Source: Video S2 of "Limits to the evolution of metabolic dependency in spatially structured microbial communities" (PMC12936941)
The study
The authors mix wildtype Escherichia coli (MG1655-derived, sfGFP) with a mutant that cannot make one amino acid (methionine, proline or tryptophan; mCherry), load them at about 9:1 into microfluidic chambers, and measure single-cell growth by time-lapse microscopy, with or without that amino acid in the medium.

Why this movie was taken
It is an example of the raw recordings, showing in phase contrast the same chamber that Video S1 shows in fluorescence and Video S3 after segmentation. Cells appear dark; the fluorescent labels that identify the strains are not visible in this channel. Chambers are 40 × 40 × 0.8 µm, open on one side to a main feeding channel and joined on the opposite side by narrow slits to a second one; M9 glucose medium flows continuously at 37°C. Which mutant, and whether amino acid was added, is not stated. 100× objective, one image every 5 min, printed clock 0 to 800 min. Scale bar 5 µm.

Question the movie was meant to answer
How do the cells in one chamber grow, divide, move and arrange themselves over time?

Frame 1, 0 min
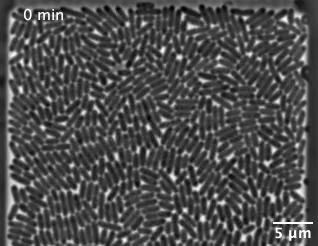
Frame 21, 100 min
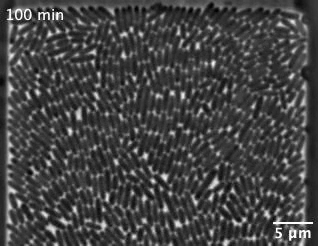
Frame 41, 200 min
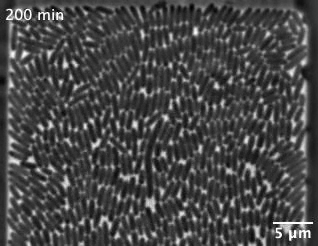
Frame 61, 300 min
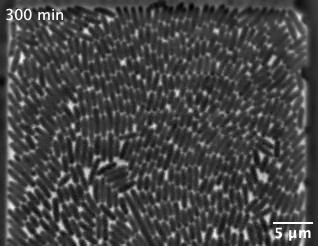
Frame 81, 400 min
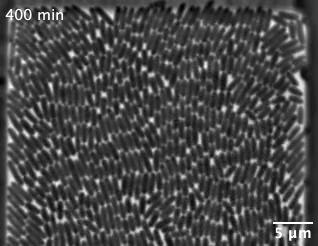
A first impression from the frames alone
A growing filament resists a stream that carries its neighbours past it. Seen: a cell of about 6–7 µm (165 min) reaches about 12 µm (240 min). Its rear end barely advances while neighbours pass by about 10 µm in 35 min; it later tilts and is lost from view by 315 min. Most other slow rods move like the wall-dragged cells around them, but this one is in the fast lane. Inference: a long rod may touch floor and ceiling over more area, be slightly wider and wedge, or average the push of many neighbours along its length. If length itself gives grip, filamentation would keep a cell from being washed out, an advantage that does not need faster growth.

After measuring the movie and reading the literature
A filament lingers while its neighbours stream past
In one crowded chamber where growing bacteria push each other towards the exit, one undivided cell moved at about a quarter of the speed of the cells streaming by for over two hours; whether its length, thickness or stickiness holds it back is not settled.

What could not be tested comes first: there is one filament in one chamber, the other two movies show the same chamber, and neither cell thickness in depth nor adhesion was measured. The cause is therefore inference.

What is seen is solid. The cells form a monolayer that grows and pushes itself towards the exit, with speed proportional to distance from the closed end, about 0.89 per hour, close to the wildtype growth the authors plot. One wildtype rod fails to divide and elongates from about 3 to 11 µm. In 17 of 17 time windows its centre was slower than the cells right beside it, and from frame 22 it moved at 0.16-0.40 of the speed of cells a few micrometres away (14 of 14 windows). Rear, centre and front all lag, so it is not averaging its neighbours' push. Neighbours overtake it, those touching it are slowed, and a gap opens ahead. A cell carried with the stream from its place at 75 min would leave in about 1.2-1.5 h; this one is still partly in view at 305 min.

The reader's explanation, that length gives grip, is neither shown nor excluded. Among other midstream cells, 111 steps of long cells matched the rest (difference 0.00, -0.11 to 0.06), but these reach only about 4 µm. The filament was already lagging mildly at about 3-4 µm, when it was among the longest cells, and slipped more as it grew.

Width is the other candidate. Wide cells lag: 209 of 3,499 steps, slower by 0.12 (0.06-0.20), an effect that survives leaving out a second long, slow cell. The filament was wider than its neighbours' median in 10 of 10 frames, by about 16%. But cells of its usual measured width lag by only about 1%, its width looked normal in four of five early frames, and one bright, fairly wide cell moved mostly with the flow. Measured width alone therefore does not explain the slip. Adhesion of this one cell would look the same. A sticky spot is unlikely: the cell travels over 10 µm and later cells cross the zone normally.

In the parts I read, the paper does not report the event; it says central cells are washed out, and its segmentation loses the filament late. Figure 3 and the supplement's pages as images were not opened. Filaments holding position by adhesion under liquid flow are known, and models give rods a mobility that depends on aspect ratio. What is left is one measured case of slip against growing neighbours. The deciding test is relative speed against width at fixed length, across all chambers and with longer cells.

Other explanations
1) Cell-specific adhesion (altered surface, damaged envelope), about 25%. For: rear nearly stationary at 135-165 min, falling elongation rate. Against: steady drift rather than stick and release. Not separable from contact drag here. 2) One sticky spot on the glass, about 3%: the centre travels from 84 to about 190 px, and the same zone has normal flow later (0.075-0.078). 3) Averaging the push along the rod, or slow elongation alone, about 2%: these would leave the centre at the neighbours' mean speed, yet rear, centre and front all lag. 4) A locally slow patch, about 5%: the adjacent sister-like cell was also slow at frames 17-22 (0.26-1.10) and cells beside and behind were slow, but immediate neighbours still overtook the filament in 17 of 17 windows. 5) Artefact (tracking aliasing, drift): excluded; passing neighbours are visible and a bright cell at the same depth moved 8-11 px/frame.

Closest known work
Nearest, opened in passages: PMC6274349, E. coli filaments retain position on adhesive surfaces under liquid shear, depending on adhesion. Same: a growing filament holds against a stream. Differs: isolated cells, liquid flow. Left as new: slip measured for one filament against the push of growing neighbours in a packed monolayer. PMC9653230 (opened passages): simulated growing rods in channels with linear velocity and mobility depending on aspect ratio through friction; no outlier filament and no measured slip. PMC9028424 (opened passages): E. coli in 1 µm-high growth channels; nothing on slip in the passages found. PMC5493932, PMC6180060, PMC5938360: search openings only.

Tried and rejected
Segmenting the segmented movie merged touching cells; Hessian centre lines on fluorescence worked but break the dim filament after about frame 37, so ends were read by eye. As positive control, objects >=34 px gave median relative speed 0.53 (n=7 steps, of which 2 lie outside the filament's neighbourhood). Sticky site: normal flow later. Brightness: weak, confounded with width. A third slow bright cell was seen but not captured by the tracker. Withdrawn on re-check: that the lag began at ordinary length. By the Hessian measure the cell was already 29 px at frame 17, above the 99th percentile (25.4 px), although that percentile is lowered by broken-up dim cells.

